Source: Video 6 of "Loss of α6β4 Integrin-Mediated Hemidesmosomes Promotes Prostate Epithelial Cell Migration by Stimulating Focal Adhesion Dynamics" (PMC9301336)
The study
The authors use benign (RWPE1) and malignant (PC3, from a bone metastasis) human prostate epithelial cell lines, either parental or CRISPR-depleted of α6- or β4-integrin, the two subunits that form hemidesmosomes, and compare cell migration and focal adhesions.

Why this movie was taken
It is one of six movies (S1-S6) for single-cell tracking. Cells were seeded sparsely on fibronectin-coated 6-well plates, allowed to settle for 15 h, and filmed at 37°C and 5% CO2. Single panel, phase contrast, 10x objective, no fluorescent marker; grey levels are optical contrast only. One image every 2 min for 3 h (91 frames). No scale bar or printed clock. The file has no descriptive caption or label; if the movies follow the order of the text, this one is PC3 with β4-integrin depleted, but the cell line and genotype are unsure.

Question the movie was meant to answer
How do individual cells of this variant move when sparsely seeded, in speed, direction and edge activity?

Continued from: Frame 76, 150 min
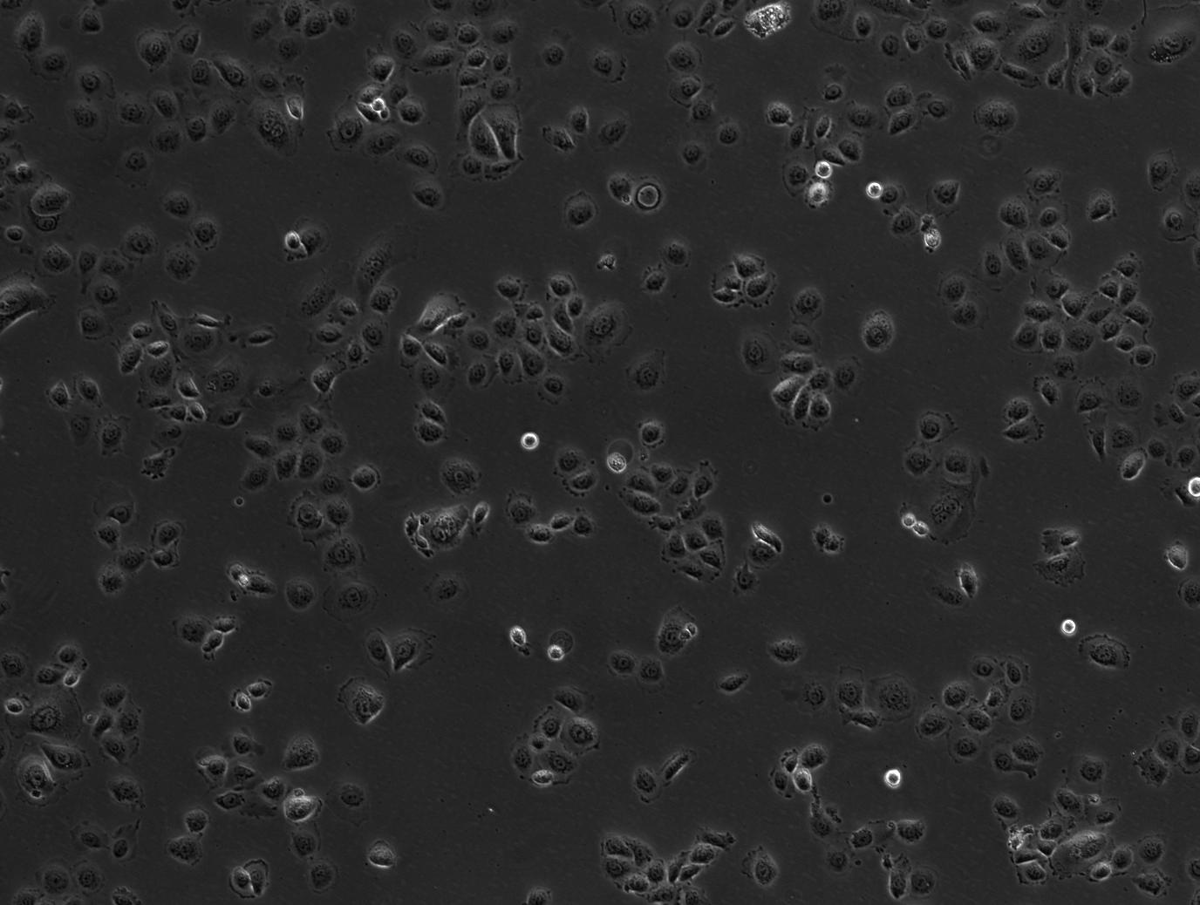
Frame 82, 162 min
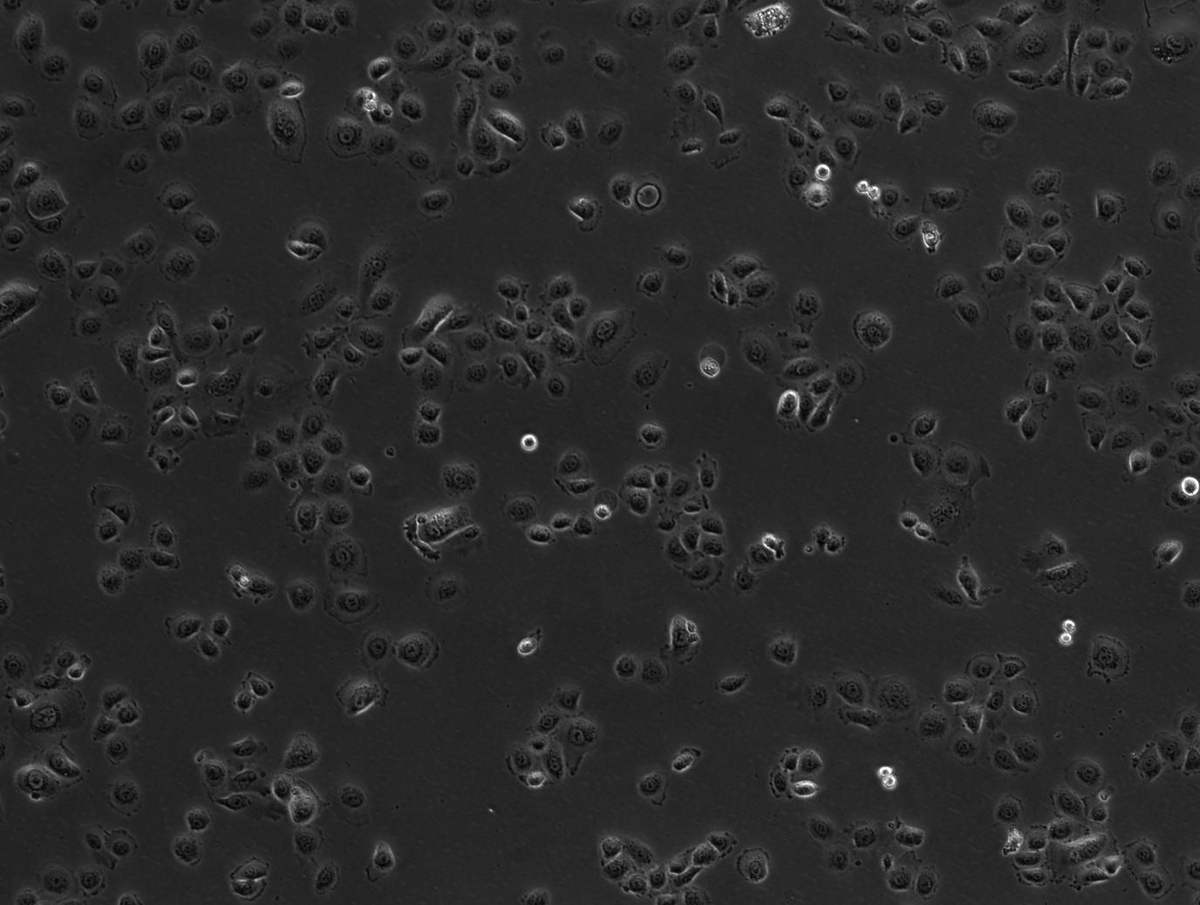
Three cells held round for a long time divide almost together, showing that they were mitotic. The two isolated spheres on the right and one in the loose group up and right of centre are single at 154 min, elongated by 156 and paired by about 158-160. A fourth, in the upper-left group, turns lumpy at 156 and resolves as two bodies by about 160, so it probably divides too. The upper of the isolated pair had been round since about 46 min, some 110 min in all, whereas the other cells rounded near 104-108 and took about 50 min. Late spindle-checkpoint satisfaction could explain the long wait; the near-synchrony may be chance. Cleavage keeps the earlier pace, suggesting that the variable step is mitotic progression, not cytokinesis. The sphere near the centre stays single, while both beside-the-giant daughters have flattened, 30-34 min after cleavage.

Contraction continues in the fan-shaped cluster right of centre, where one spindle shortens into a bright capsule by 158-162 min, perhaps entering mitosis.

Both balloon-rimmed spheres drift on. One leaves its false-doublet partner, then slows and deflects against the central group; the other pauses near an attached cell, then moves on. That fits flow with brief, weak contacts. Most spread cells reshape with little net travel.

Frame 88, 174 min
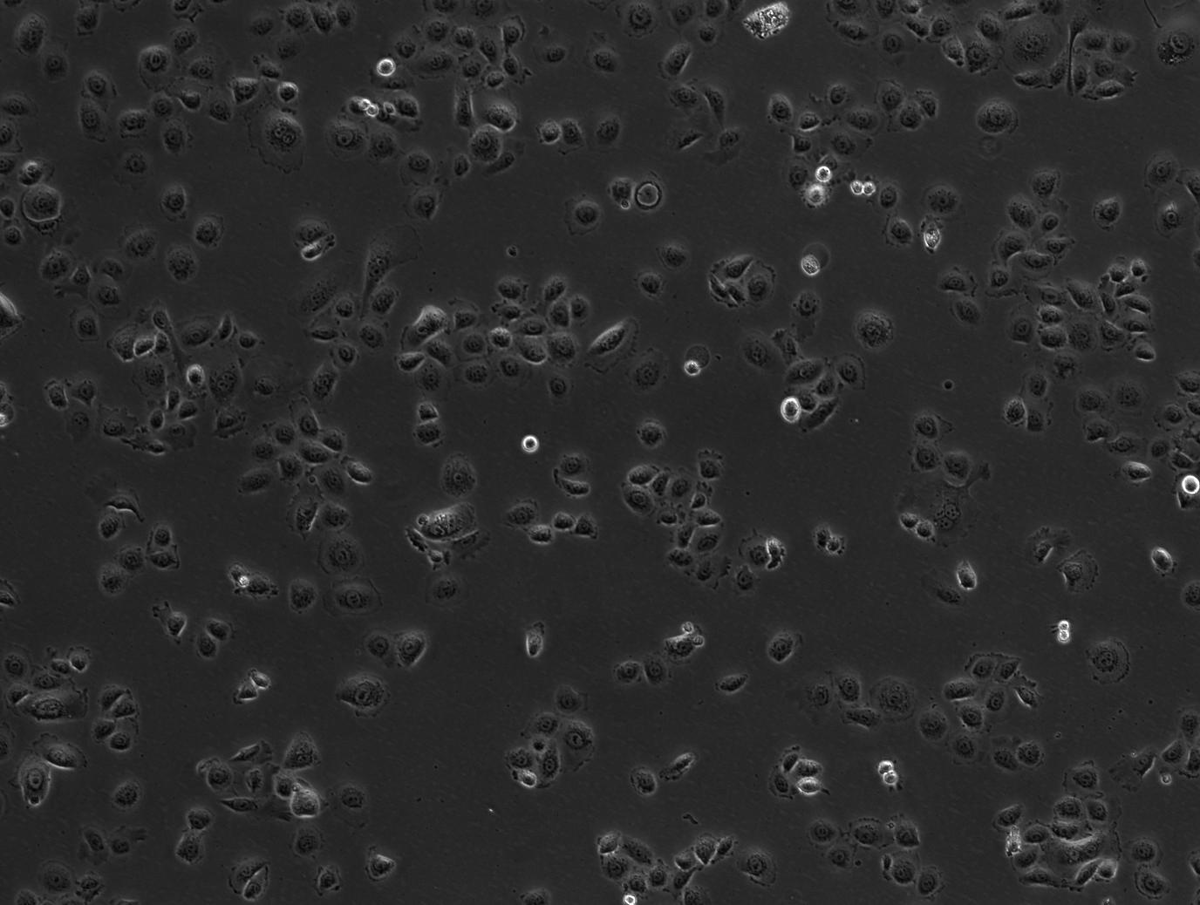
The cells are still loading the mitotic pool while newborn daughters wait to re-adhere, and I see no clear new cleavage. The bright capsule in the fan-shaped cluster right of centre draws in to a nearly round, still slightly oval body by 174 min, and an oval cell in the upper-left group becomes a smooth sphere by about 172. Both are probably entering mitosis, with cortical stiffening and adhesion loss. The spheres near the centre and up and right of centre stay single after more than 30 min. The three clear pairs that divided near 158-160 remain round and touching, as expected well before respreading.

Tension keeps cycling. The left-margin giant contracts into a bright wedge and draws most of its body out of the field between 164 and 174 min, one of the larger displacements of an attached cell here. A bright-edged cell above the centre flattens within about 4 min, and a large upper-left cell loses its taut edge and becomes a broad disc. Meanwhile a spindle on the right withdraws its processes into a compact oval, probably by contraction.

Both balloon-rimmed spheres continue up and right in similar steps past stationary cells, supporting flow. Most attached cells still reshape rather than travel far.

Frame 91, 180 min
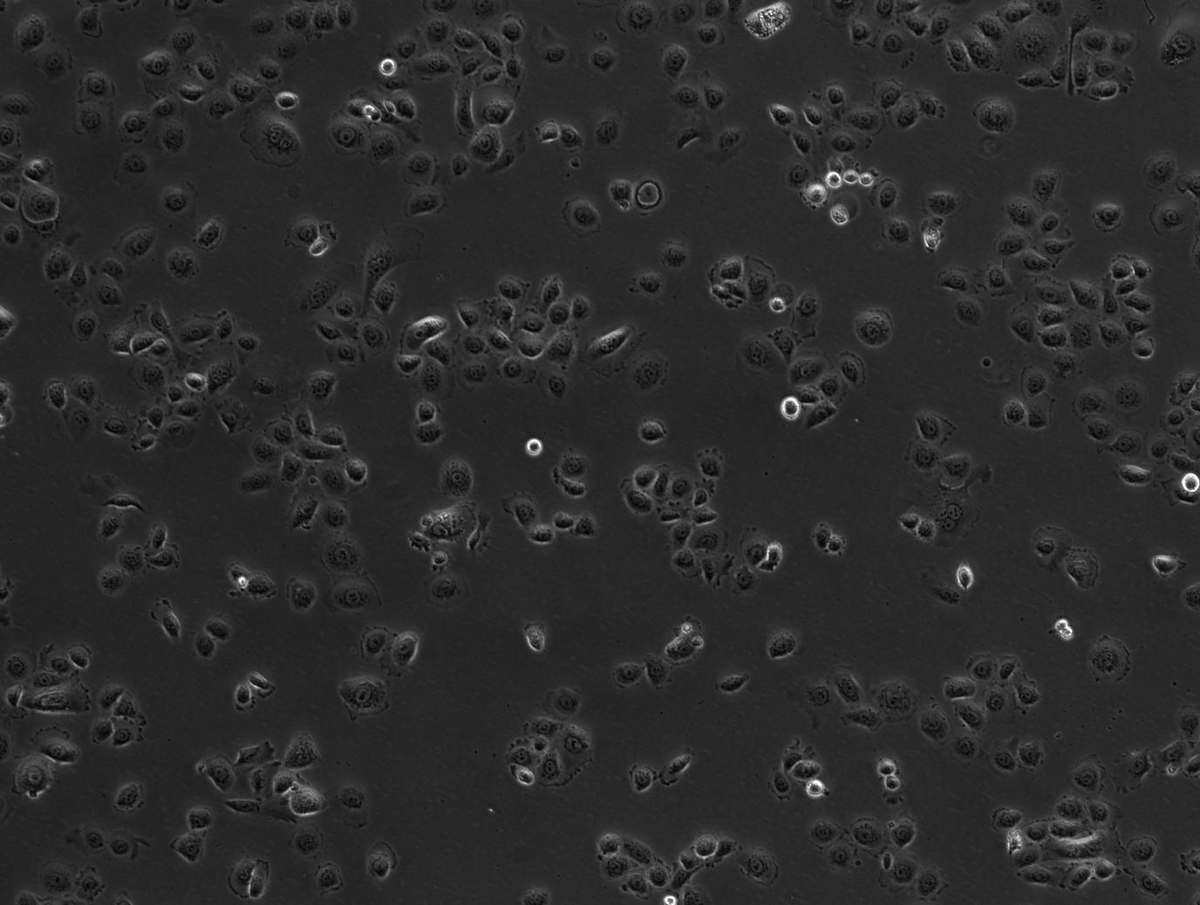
The film ends with the cells still cycling between grip and release, and I see no completed cleavage. The three clear pairs born near 158-160 min remain round, but sisters up and right of centre and lower right edge apart, as earlier daughters did before respreading. The upper-left cell that rounded by about 172 min stays a smooth, single sphere, so mitosis remains likely. A bright lens-shaped cell in the small group left of the lower-right pair rounds by about 178, but it also rounded near 92-100 and 128-136 min and relaxed each time without dividing, so renewed contraction is as plausible as mitosis. The sphere near the centre stays uncleaved nearly 40 min after rounding.

The cell that rounded up and right of centre by 140 min, still undivided, has shifted against the daughters beside it, making a false row of three, while both balloon-rimmed spheres keep drifting.

Over 3 h, most attached cells show vigorous edge activity and reversible contraction but little directed travel: the typical cell ends less than half its own diameter from where it began, with no direction shared across the field. Without identified control cells, that cannot be attributed to integrin loss; tracking should exclude floating and mitotic cells.

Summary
These cells hold fibronectin through integrin adhesions, extend their edges with actin and pull inward with actomyosin; mitosis requires them to give up much of that grip and rebuild it. Hemidesmosomes and individual adhesions are not visible here. From 0 to 180 min, most attached cells ruffled, spread and contracted, often reversibly: the left-margin giant drew in its process by 42 min, relaxed by 68, tightened to an ellipse by 88, loosened by 98 and contracted out of the field after 164.

Many bright spheres proved mitotic. At least 18 clear cleavages occurred, at roughly 6-14, 22-28, 38-50, 70-78, 84-104, 122-128 and 154-160 min, with two more probable ones in lumpy cells. Cleavage usually took 4-6 min. In twelve cells followed from rounding, the round phase before elongation lasted 40-57 min in ten, about 65 min in one and about 110 min in another; one sphere at the right margin never divided in 180 min. Daughters that could be followed usually flattened 20-45 min after cleavage, often one before its sister. Some rounded cells relaxed undivided, and a few spheres drifted without protrusions, probably carried by medium.

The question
The movie answers this partly. Edge activity is clearest: many attached cells repeatedly protrude and retract, often on several sides, without one front persisting. Automatic tracks of about 330 moving features, mostly cells, put the median 3 h displacement a little under half a cell diameter, against a path of nearly two diameters (net/path about 0.3); about a fifth ended roughly a diameter or more away. Headings showed no common direction. Displacement and persistence are therefore low.

Speed in micrometres cannot be stated without a scale, and many cells touch, so this is not purely single-cell behaviour. Floating, rounded and dividing cells should be excluded. The cells look like the flat, spread cells of companion movies 4 and 5 and unlike the smaller, rounder cells of movies 1-3, which fits one cell line in the last three. Paths here were roughly 10-15% longer than in movies 4 and 5, but with one field each and no confirmed genotypes, this cannot be attributed to β4 loss. In wound assays, β4-deficient PC3 cells did migrate faster than parental ones [PMC9307480].

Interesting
First, the rounded phase varies far more than cleavage. An isolated cell on the right stayed round from about 46 to 156 min, then divided. Late checkpoint satisfaction could explain this, perhaps from spindle errors. I am confident of the variation, but not of the cause. Labelled chromosomes and a checkpoint inhibitor such as reversine, in parental and depleted cells, would test it.

Second, sisters can respread unequally. Of the above-centre pair born by 14 min, one flattened by 36 and the other only at about 80; other pairs differed by around 10 min. They may inherit different adhesion remnants or meet different neighbours. The asymmetry is clear in several pairs, its cause is not. Paxillin and active β1-integrin imaging on isolated micropatterns would help.

Third, some very large cells tighten and relax repeatedly, the left-margin giant over tens of minutes. Polyploidy might accompany unusual contractility, but both links are guesses; the shape reversals are clear. DNA content, traction-force imaging and ROCK inhibition would test whether actomyosin drives them and whether ploidy matters.

